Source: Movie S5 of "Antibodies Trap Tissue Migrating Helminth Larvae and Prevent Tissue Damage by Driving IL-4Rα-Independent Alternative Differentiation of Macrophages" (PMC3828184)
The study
The authors infect mice with the natural intestinal roundworm Heligmosomoides polygyrus bakeri, clear the worms with a drug, infect again with 200 larvae (challenge infection), and ask how antibodies and macrophages act on larvae in the gut wall. One factor tested is arginase-1, a macrophage enzyme that breaks down L-arginine.

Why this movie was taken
It is the test of arginase inhibition in the animal. C57BL/6 mice were given the arginase inhibitor BEC (0.2%, 100 µl by mouth, once daily) during challenge infection. On day 4 the small intestine was removed, and pieces of upper duodenum were covered with a cover slip and filmed at once (ex vivo) by light microscopy with a 10× objective. No fluorescent marker is described. Clips appear to follow one another; those labelled BEC are from treated mice, and the unlabelled opening frame is probably an untreated control, though this is not certain. The methods give 20 frames, 3 s apart, over 60 s per series; playback is edited and may repeat frames. No clock or scale bar is visible in the frames supplied.

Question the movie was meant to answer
How much do larvae in the gut tissue move, and does this differ with BEC treatment?

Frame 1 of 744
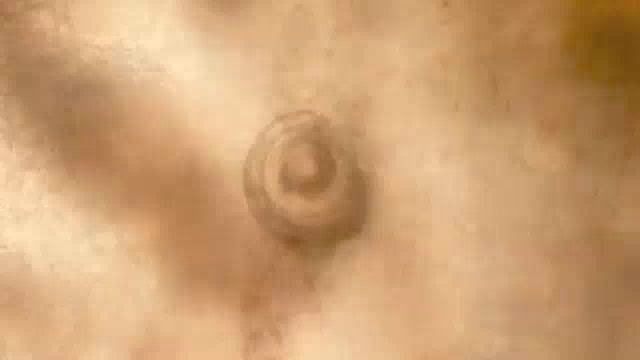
A single *Heligmosomoides polygyrus* larva lies tightly coiled in the wall of the upper duodenum, its body wound in nested turns and set off from the surrounding tissue by its own unstained contrast. In this parasite's normal life cycle, swallowed larvae penetrate the mucosa, settle in the outer gut wall near the muscle, feed, moult and return to the lumen as adults about a week later. At day 4 the larva should therefore still be a growing tissue stage, powered by body-wall muscle working against a pressurised cuticle.

Challenge infection changes its surroundings. In primed mice, antibodies and Th2 cytokines such as IL-4 and IL-13 help gather alternatively activated macrophages around larvae, and these make arginase-1, which converts L-arginine to ornithine and urea. BEC blocks that enzyme, so the movie asks whether larval movement depends on it. Ornithine products or local arginine depletion could plausibly act on worm muscle.

This larva, probably from an untreated mouse, keeps a compact coil with distinct turns, so its body looks structurally intact. Coiling alone does not show impairment, since confined larvae commonly coil, and one frame cannot show movement. The hazy tissue around it may hold host leukocytes, but individual cells and bound antibody cannot be resolved here.

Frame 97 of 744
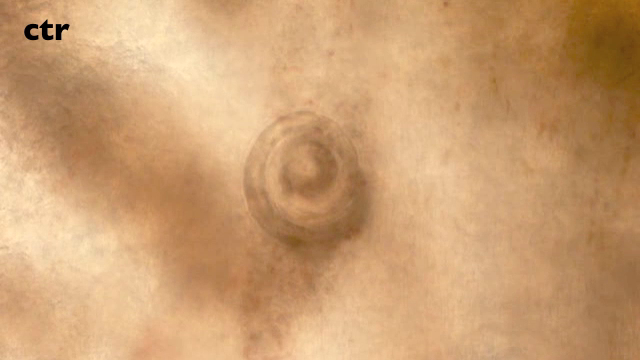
The control larva holds its coil still for about 48 s: its turns keep their outline and position in the gut wall, with no uncoiling, travelling body bend or advance through the tissue, and the innermost turns do not rotate or slide against the outer ones. The "ctr" label now confirms that this is the control clip, so the host's arginase was not blocked by BEC. New images arrive at a steady step, one every 3 s of real time by the published interval, so the larva was sampled about sixteen times while it rested.

Low activity fits the idea that arginase-1-positive macrophages around the larva restrain its muscle, but it does not prove it. The larva could also be tightly confined, cooled after the gut was removed, or quiet around its moult from third to fourth stage, which in this species falls 90-96 h after infection [PMC10225086], just when this gut was taken. The intact coil gives no sign of body breakdown, so reduced movement need not mean death. The BEC larvae are the needed comparison.

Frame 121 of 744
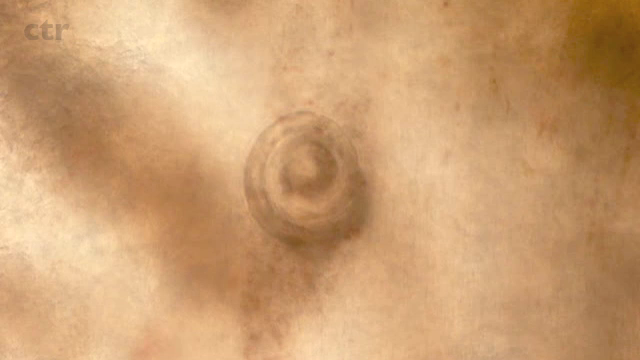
The control larva stays coiled and shows no movement over the last seconds of its minute: each turn keeps its place against its neighbours, and neither the outer edge nor the centre of the coil shifts beyond the slight settling of the wall it lies in. With the earlier stretch, that makes about a minute in which no bend was started and no turn slid on another.

The surrounding gut wall is equally still, with no visible smooth-muscle contraction carrying the larva along. A quiet wall would make it easier to credit any later displacement to the worm's own muscle. However, host and parasite being motionless together also fits a cooled, compressed preparation. Only a few new images arrive as the label fades, one of them held for two steps, so this interval adds a little independent evidence of rest. It cannot tell a paralysed larva from a resting or confined one.

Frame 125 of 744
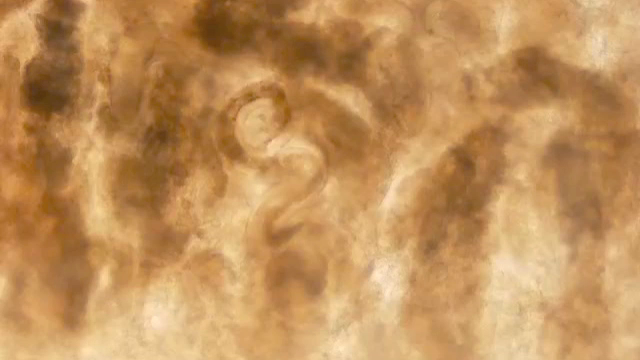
A different larva now lies in another piece of gut wall, so its looser shape is not the control larva uncoiling: that animal stayed still until the clip changed. The new larva curls one part of its body into an open hook, then bends the opposite way into an S that fades into deeper tissue. Nematodes make such alternating bends by shortening dorsal muscle in one stretch and ventral muscle in the next, while the pressurised cuticle springs the body back. The posture would suit a larva working its way through tissue, but a passive worm could also be held this way by the tissue around it.

The larva holds this pose over the frame or two visible so far, too brief to judge motility. No label identifies the treatment yet, so the open posture cannot be credited to BEC. The surrounding tissue is darker and more uneven, perhaps from mucosal folds or cell infiltrate, and may confine this larva differently.

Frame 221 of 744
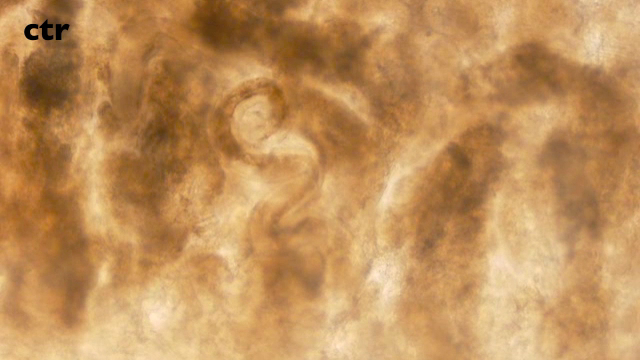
This second larva is also a control, as the "ctr" label now shows, so its open posture arose without BEC and posture alone cannot separate the treatments. It stays where it is in the gut wall: the hooked part keeps its curve, no bend travels along the body, and neither end advances. The deeper limb of the S does change modestly, its outline shifting and its dark lower edge blurring by the end. That could be a weak, local contraction of body-wall muscle. However, the neighbouring tissue also shifts subtly, so slow settling of the excised gut or a drift in focus could explain it equally well.

Two control larvae in different postures now show little or no net movement, which makes a posture-specific explanation such as tight coiling less likely. Restraint by arginase-1-producing macrophages remains possible, but so do tissue confinement, cooling and the moult. The treated larvae are still needed for comparison.

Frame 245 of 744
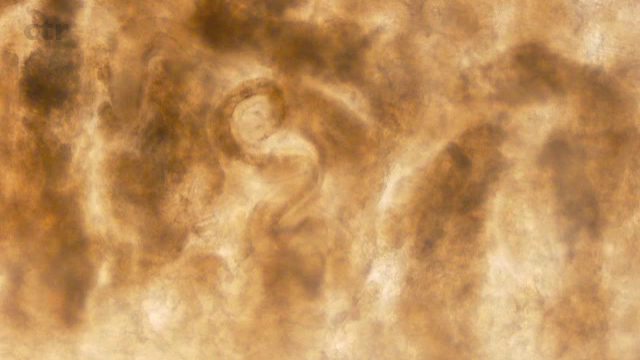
The second control larva stays at rest to the end of its minute: its hook keeps the same curvature, the S-bend does not travel, and neither visible limb slides through the gut wall. The deeper limb, whose outline shifted modestly earlier, shows no further displacement beyond slight differences in sharpness. That gives no support to a continuing body-wall contraction, although a single weak twitch earlier remains possible.

A nematode holding a bend without propagating it could have sustained muscle tone, relaxed muscle in a body moulded by tissue, or no muscle activity at all, and these look alike here. The surrounding mucosa has almost stopped creeping as well, so host contraction is not masking movement; the slow, fading creep of the whole wall looks like excised tissue settling under the cover slip. As the label fades, a few new images still arrive, so this stillness adds modestly to the record of an inactive control, but it does not say whether arginase-1 is the cause.

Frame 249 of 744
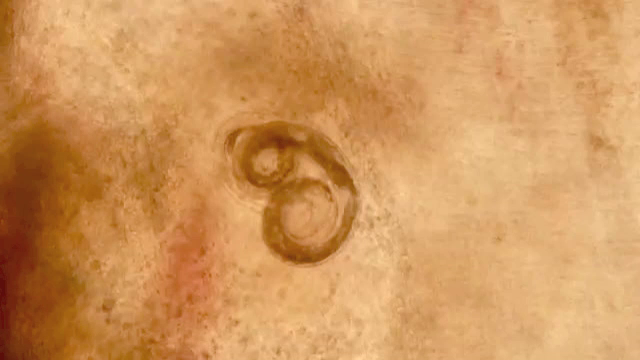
A third larva now lies in another piece of gut wall, folded into two loops of different size, one curled tightly and the other wider. The second control larva kept its bends until the clip changed, so this is a new animal, not a change of posture. Its body is evenly thick and sharply outlined, with no sign of collapse or breakdown.

A thin, clear rim follows the outside of the loops. It is probably the edge of a tissue pocket around the worm; a cuticle loosening at the moult is possible but less likely, since the rim follows the folded body as a whole. Faint parallel striations in the neighbouring tissue may be smooth-muscle fibres, which would fit the larva's usual site in the outer wall, and the reddish patch beside it could be blood. Specks nearby cannot be identified as macrophages.

The larva shows no movement over the frame or two available, and no label gives its treatment yet, so it does not yet test BEC.

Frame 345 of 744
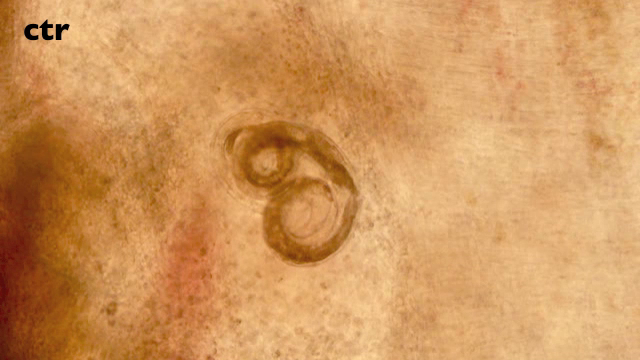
This third larva is also a control, as the "ctr" label now shows, and it too stays at rest: both loops keep their size and overlap, the body does not slide along its own curve, and neither end advances over about 48 s. The clear rim keeps its shape around the worm. If it is the edge of a tissue pocket, bends strong enough to push against that edge should deform it, and none do. Sampling every 3 s could miss a brief twitch that returned to the same posture, but not sustained crawling.

Small loose bodies do move just outside the worm. A rounded one that first lies at the outer edge of the rim comes free late in this stretch and drifts away, and fainter ones to the side drift the same way while the tissue behind them stays fixed. They are probably loose host cells or debris carried by fluid under the cover slip, and they show that time is passing while the worm stays still.

Three controls in different postures now agree on little net movement. That is consistent with arginase-1 from macrophages weakening worm muscle, but shared cooling, compression or developmental stage would also affect all three. Its body still looks intact, so immobility here is not evidence of death.

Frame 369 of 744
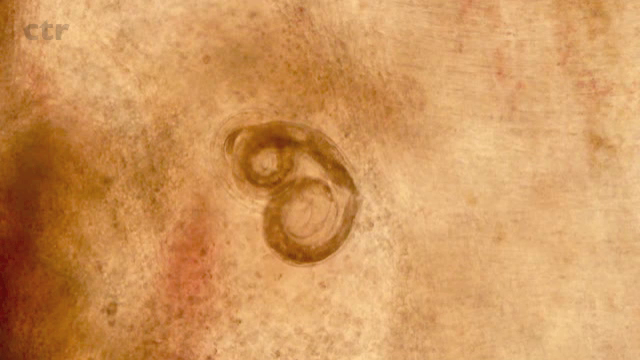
The third control larva remains at rest: both loops keep their size and overlap, no bend passes along the body, and the clear rim around it is undeformed. The gut wall is equally quiet, with no smooth-muscle contraction that could mask or mimic worm movement.

The faint rounded body that came away from the edge of the worm's pocket keeps drifting in steps past tissue that stays fixed, covering about four of its own diameters in the last few images, roughly 10 s. It is probably a loose host cell or particle carried by fluid under the cover slip, since a leukocyte crawling through tissue would be expected to take minutes over such a distance.

The continuing drift supports a full minute of inactivity in this larva. It does not separate arginase-1-dependent restraint from cooling, confinement or the moult.

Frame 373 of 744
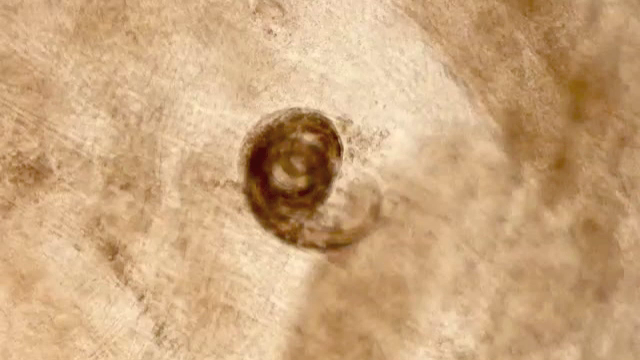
A fourth larva now lies in another piece of gut wall, wound into a compact stack of turns with one paler limb curving out beside it. The third control held both its loops until the clip changed, so this is a new animal, not a larva coiling up. The stack probably looks dark because light crosses several body thicknesses, including the granule-rich worm intestine, whereas the free limb is a single thickness and seems to pass toward another tissue depth. That limb is where body-wall bending should be easiest to see, since the packed turns could slide over one another unnoticed.

Fine parallel striations in the surrounding wall are probably smooth-muscle fibres. Granular material clusters at the coil's edge and could be host cells or debris, but macrophages cannot be identified.

The larva shows no clear movement in the frame or two available. No label gives its treatment yet, and its coil resembles the first control's, so posture says nothing about BEC.

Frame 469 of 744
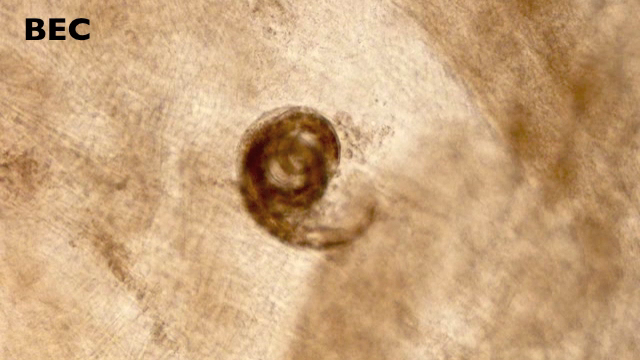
The first larva identified as coming from a BEC-treated mouse makes at most a slight movement: over about 48 s it keeps its coil, does not crawl, and passes no bend along its body. The stack of turns edges away from the granular cluster beside it by about a tenth of a body width, slowly and in one direction. It moves as one piece, with no clear sliding or rotation of one turn over another, and the free limb shifts with it only in part, its end becoming darker and better defined.

The gut wall is deforming too: a neighbouring fold creeps by a similar amount in another direction, while other parts of the wall move less. Settling of the excised tissue is therefore the likelier cause of the shift, although weak body-wall contraction pulling on the coil remains possible.

BEC treatment therefore has not produced obvious motility in this larva so far. That does not rule out a role for arginase-1: enzyme inhibition in the gut wall is not measured here, and treated larvae may vary.

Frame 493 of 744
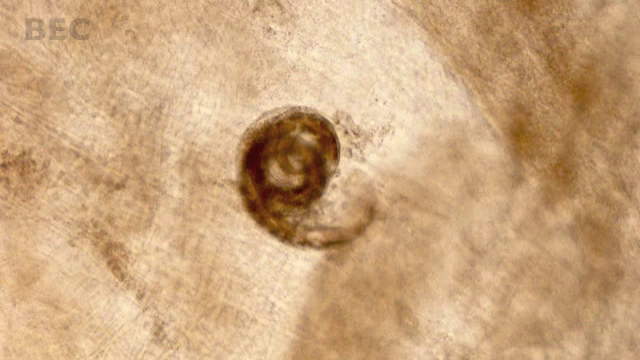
The BEC-treated larva rests through this stretch: its stacked turns keep their arrangement and the free limb holds its curve. The slight creep of the whole coil goes on in the same direction, but more slowly and by a distance too small to matter for locomotion, while the wall and the neighbouring fold go on creeping as well. A shift that fades smoothly, never reverses and is shared by the tissue looks like settling of the excised gut. Rhythmic body-wall bending should instead have carried the limb back and forth.

No smooth-muscle contraction is visible in the surrounding layer. A few new images arrive as the label fades, so the stillness is real for these seconds. So far this treated larva is about as inactive as the controls, but one tightly coiled animal cannot settle the effect of arginase inhibition.

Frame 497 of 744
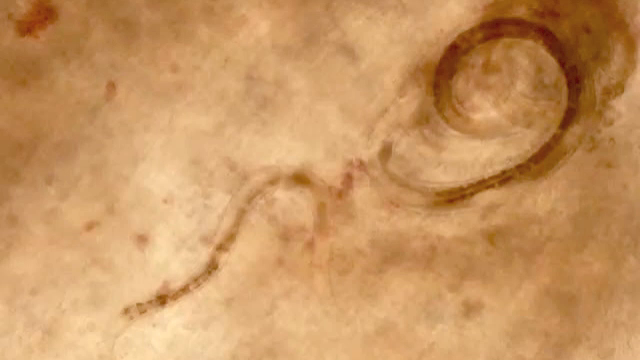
A new piece of gut wall now holds a much more extended worm body: a thick stretch makes one wide loop and runs into a long shallow curve, while a more slender stretch winds away as a separate S. These are probably two larvae, since the stretches differ in width and no clear body joins them, but one animal passing out of focus between them is possible. The treated larva kept its coil until the clip changed, so this is not that animal uncoiling.

In both stretches a dark, partly beaded core runs inside a paler body, probably the granule-filled intestine within body wall, and its orderly course suggests intact anatomy. Small reddish patches nearby may be blood in capillaries or leaked where larvae damaged tissue.

Long, open bends leave room for visible undulation, making this a better motility test than a packed coil. Nothing moves over the frame or two available, and no label yet confirms BEC, so posture cannot be credited to arginase inhibition.

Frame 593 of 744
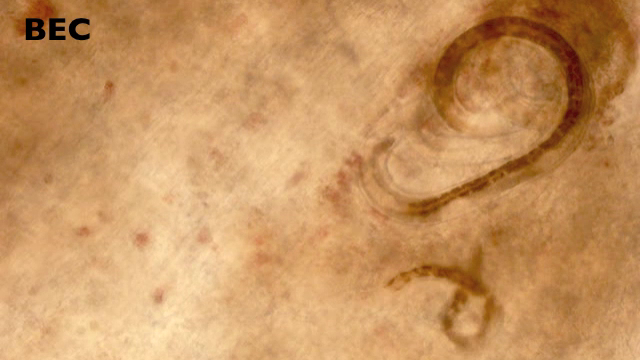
The slender larva, now labelled as coming from a BEC-treated mouse, is actively crawling. It leaves its S, pushes its leading end past the larger worm, curls that end into a loop and draws its hind body in behind. Once the new path forms, its trough and crest stay nearly fixed in the tissue while the beaded intestine slides through them. That is nematode undulation: alternating dorsal and ventral contractions send bends backward along the body and, pushing against tissue, drive it forward. It first covers about two thirds of its visible length in some 18 s, then slows to roughly a third of that speed as it rounds the loop. Reddish landmarks stay put, so drifting gut cannot explain this.

Its departure confirms two separate larvae, and the larger one moves too. After resting for about 15 s it starts to slide along its own curve, all the way round the wide loop and into the narrower bend, by more than one body width. Its intestine, the bulge on its flank and the dark end of its narrow limb all advance the same way, and a thicker part of the body fills the bend. Gut contents alone would not carry all of these, so the worm itself is probably creeping along a fixed path.

This is the first locomotion in the movie, and it fits arginase-1 restraining larval muscle. However, the other treated larva barely moved, and these two worms may simply be less confined.

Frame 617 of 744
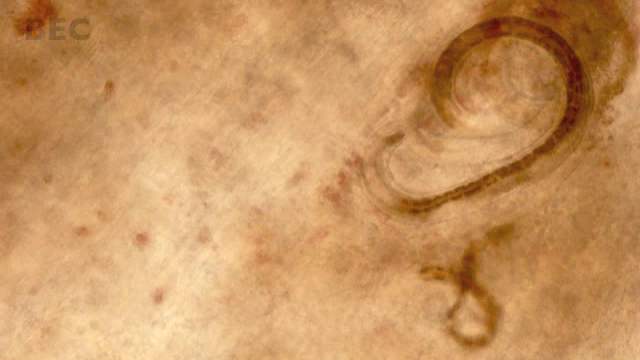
The slender larva from the BEC-treated mouse keeps crawling at its slower pace, threading its body through the loop it has made. Its beaded hind end shortens steadily toward the point where the body crosses itself, while the leading end emerges beyond that crossing and reaches toward the larger larva. The loop stays nearly in place as body passes through it, so the worm is probably pushing its bends against the tissue with coordinated body-wall contractions. The emerging end is blurred, which suggests it lies at another depth and that the worm crosses over itself in three dimensions.

The advance seems to halt and then resume, but only because one image is held. The larger larva goes on sliding slowly along its fixed curve, so that its whole advance in this clip reaches about one and a half body widths. It is slower now than in mid-clip, as if a bout of movement were ending.

Both treated neighbours therefore moved along their own tracks within the same minute, which fits relief from arginase-1 restraint. They share one piece of gut, though, so they count as one sample of the treatment rather than two.

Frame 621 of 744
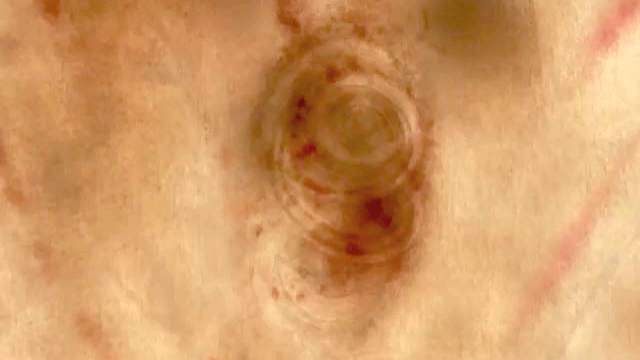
Another larva now lies in a new piece of gut wall, rolled into several concentric turns within a rounded pocket. The slender treated larva showed no clear further advance in the last moments before the clip changed, too briefly to tell whether it stopped.

Dark red patches sit among and below the new larva's turns. They are probably blood leaked from capillaries damaged as the larva burrowed or fed, or host blood pooled in its pocket; blood in the worm's own intestine is less likely, since the patches are irregular and do not follow its body. The straight pink streaks in the wall nearby are probably blood vessels. The pocket may also hold host cells, but macrophages cannot be identified.

The larva holds still over the frame or two visible, and no label gives its treatment yet. If it proves to be from a BEC-treated mouse, its coil will test whether motility extends beyond the loosely confined crawler.

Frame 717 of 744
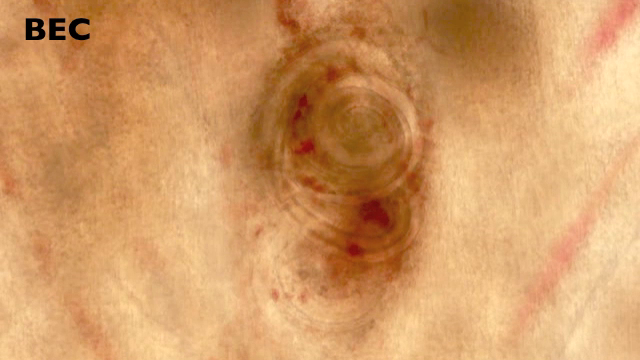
This coiled larva also comes from a BEC-treated mouse, as the label now shows, yet it stays at rest for about 48 s: its nested turns stay in the same pocket, no loop opens, and no bend pushes into the surrounding wall. The innermost turns and the lower loop beside the largest blood patch become easier to see early on because the image sharpens, but after that no turn slides or rotates against the next. The blood patches hold their places among the turns, which argues against writhing. A perfectly smooth body sliding along its own coil could still go unnoticed, but the visible marks along the turns do not travel.

Arginase inhibition therefore has not visibly mobilised every larva: the two neighbours in the previous treated clip moved along their own tracks, one fast and one slowly, while this larva and the first treated one rested in tight coils. Uneven BEC delivery, tight confinement, developmental stage or a pause between bouts of movement could explain the difference. The movie fits arginase-1 restraining motility in some larvae, but counting and tracking many more is needed to show a treatment effect.

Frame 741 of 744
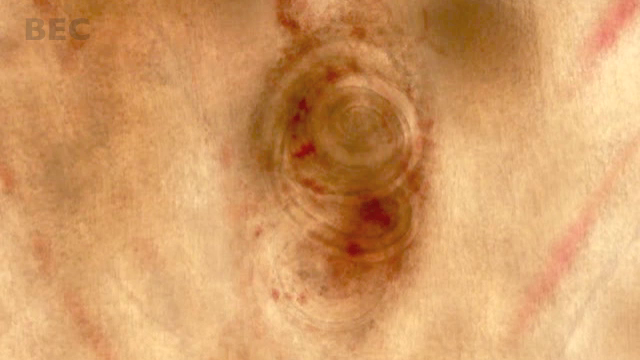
The coiled larva from the BEC-treated mouse stays at rest to the end of its minute: its nested turns keep their spacing, and the blood patches among them hold their places. Ongoing writhing is unlikely, although a larva holding its coil with steady muscle tone would look the same as one with relaxed muscle. The surrounding wall and its probable vessels are equally still, and the last few images are as quiet as the rest.

Across the movie, three control larvae made no movement of their own that can be told from settling tissue, each over about a minute. Among four larvae in the treated clips, one crawled vigorously, its neighbour slid along its own curve by about one and a half body widths, and two stayed coiled. That pattern fits arginase-1 helping to restrain worm muscle, with incomplete or variable release under BEC. Confinement could also explain it, because the two that moved lay in the same piece of gut and were the least tightly packed treated larvae.

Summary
*Heligmosomoides* larvae in the gut wall move by alternating dorsal and ventral muscle contraction against a pressurised cuticle, pushing their bends against host tissue. In primed mice, antibodies help macrophages gather and make arginase-1, which may weaken that muscle; BEC blocks the enzyme. None of these molecules is visible here. Places in the movie are given as frame numbers. Each of the six clips holds about 20 images, one every 3 s by the published interval, so each covers about a minute.

Three control larvae, one coiled (1–121), one in an S (125–245) and one in two loops (249–369), stayed in place with intact-looking bodies, apart from slow settling of the wall around the second. Loose bodies drifted past the third while it stayed still (about 283–369). The first BEC-treated larva stayed coiled and shifted by about a tenth of a body width, probably with settling tissue (373–493). In the next treated clip, a slender larva crawled past a larger neighbour, curled into a loop and threaded its body through it, fast at first and then at about a third of that speed (497–617). The larger one rested until about frame 521, then slid along its own curve by about one and a half body widths (527–617). The last treated larva stayed coiled among blood patches (621–741).

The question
The movie answers partly. Control larvae made little or no net movement (1–121, 125–245, 249–369). Of four larvae in BEC clips, one crawled strongly, one slid slowly (both 497–617) and two stayed coiled (373–493, 621–741). Locomotion was therefore seen only with BEC, which fits arginase-1 restraining larval muscle, but it was seen in one of three treated pieces of gut.

The clips are few and selected, and the number of mice is unknown. The two larvae that moved were also the least confined treated ones. Cooling or a tight coil does not by itself abolish visible movement: in a companion movie of the same preparation, a coiled larva in a mouse lacking the FcRγ chain writhes in place. Arginase activity was not measured, and stillness does not show death. Later work found that mice lacking arginase-1 in blood-derived and endothelial cells still trapped larvae normally, and warned that a systemic inhibitor can have other effects [PMC10109486]; that study counted trapped larvae on day 9, not motility on day 4. Blind tracking of many larvae is needed.

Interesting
1. Neighbouring treated larvae differed in width and speed (497–617). The difference is clear; its cause is not. Day 4 is when third-stage larvae moult to the fourth stage, 90–96 h after infection [PMC10225086], so the two may lie on either side of that moult; sex or local macrophage density could also matter. Test by tracking larvae, then staging and sexing them and staining arginase-1 around each.

2. The larger treated larva rested, slid, then slowed, all within a minute. Movement may come in bouts, so a larva that is still for a minute may only be pausing. That would weaken any verdict from single short clips. Test by filming warmed tissue for an hour and asking whether BEC changes how often bouts start, how long they last, or how fast the worm moves in them.

3. The bends of the crawler, once its path had formed, and the larger worm's loop stayed nearly fixed in the tissue while the body slid through them. I am fairly confident of this. The wall may give traction, so tissue stiffness could limit movement as well as muscle strength. Test by comparing the same larvae in the wall, freed into medium and in gels of graded stiffness, with and without arginase products such as ornithine.

4. Red patches lay among the turns of the last treated larva (621–741). They are probably blood, but whether from feeding, burrowing or dissection is a guess. Arginase-1-expressing macrophages are thought to limit tissue damage in this infection by restraining larvae [PMC4373753], so blocking the enzyme might worsen bleeding. Test by staining red cells and vessels around larvae in many treated and control mice, and by checking worm intestines for haemoglobin.

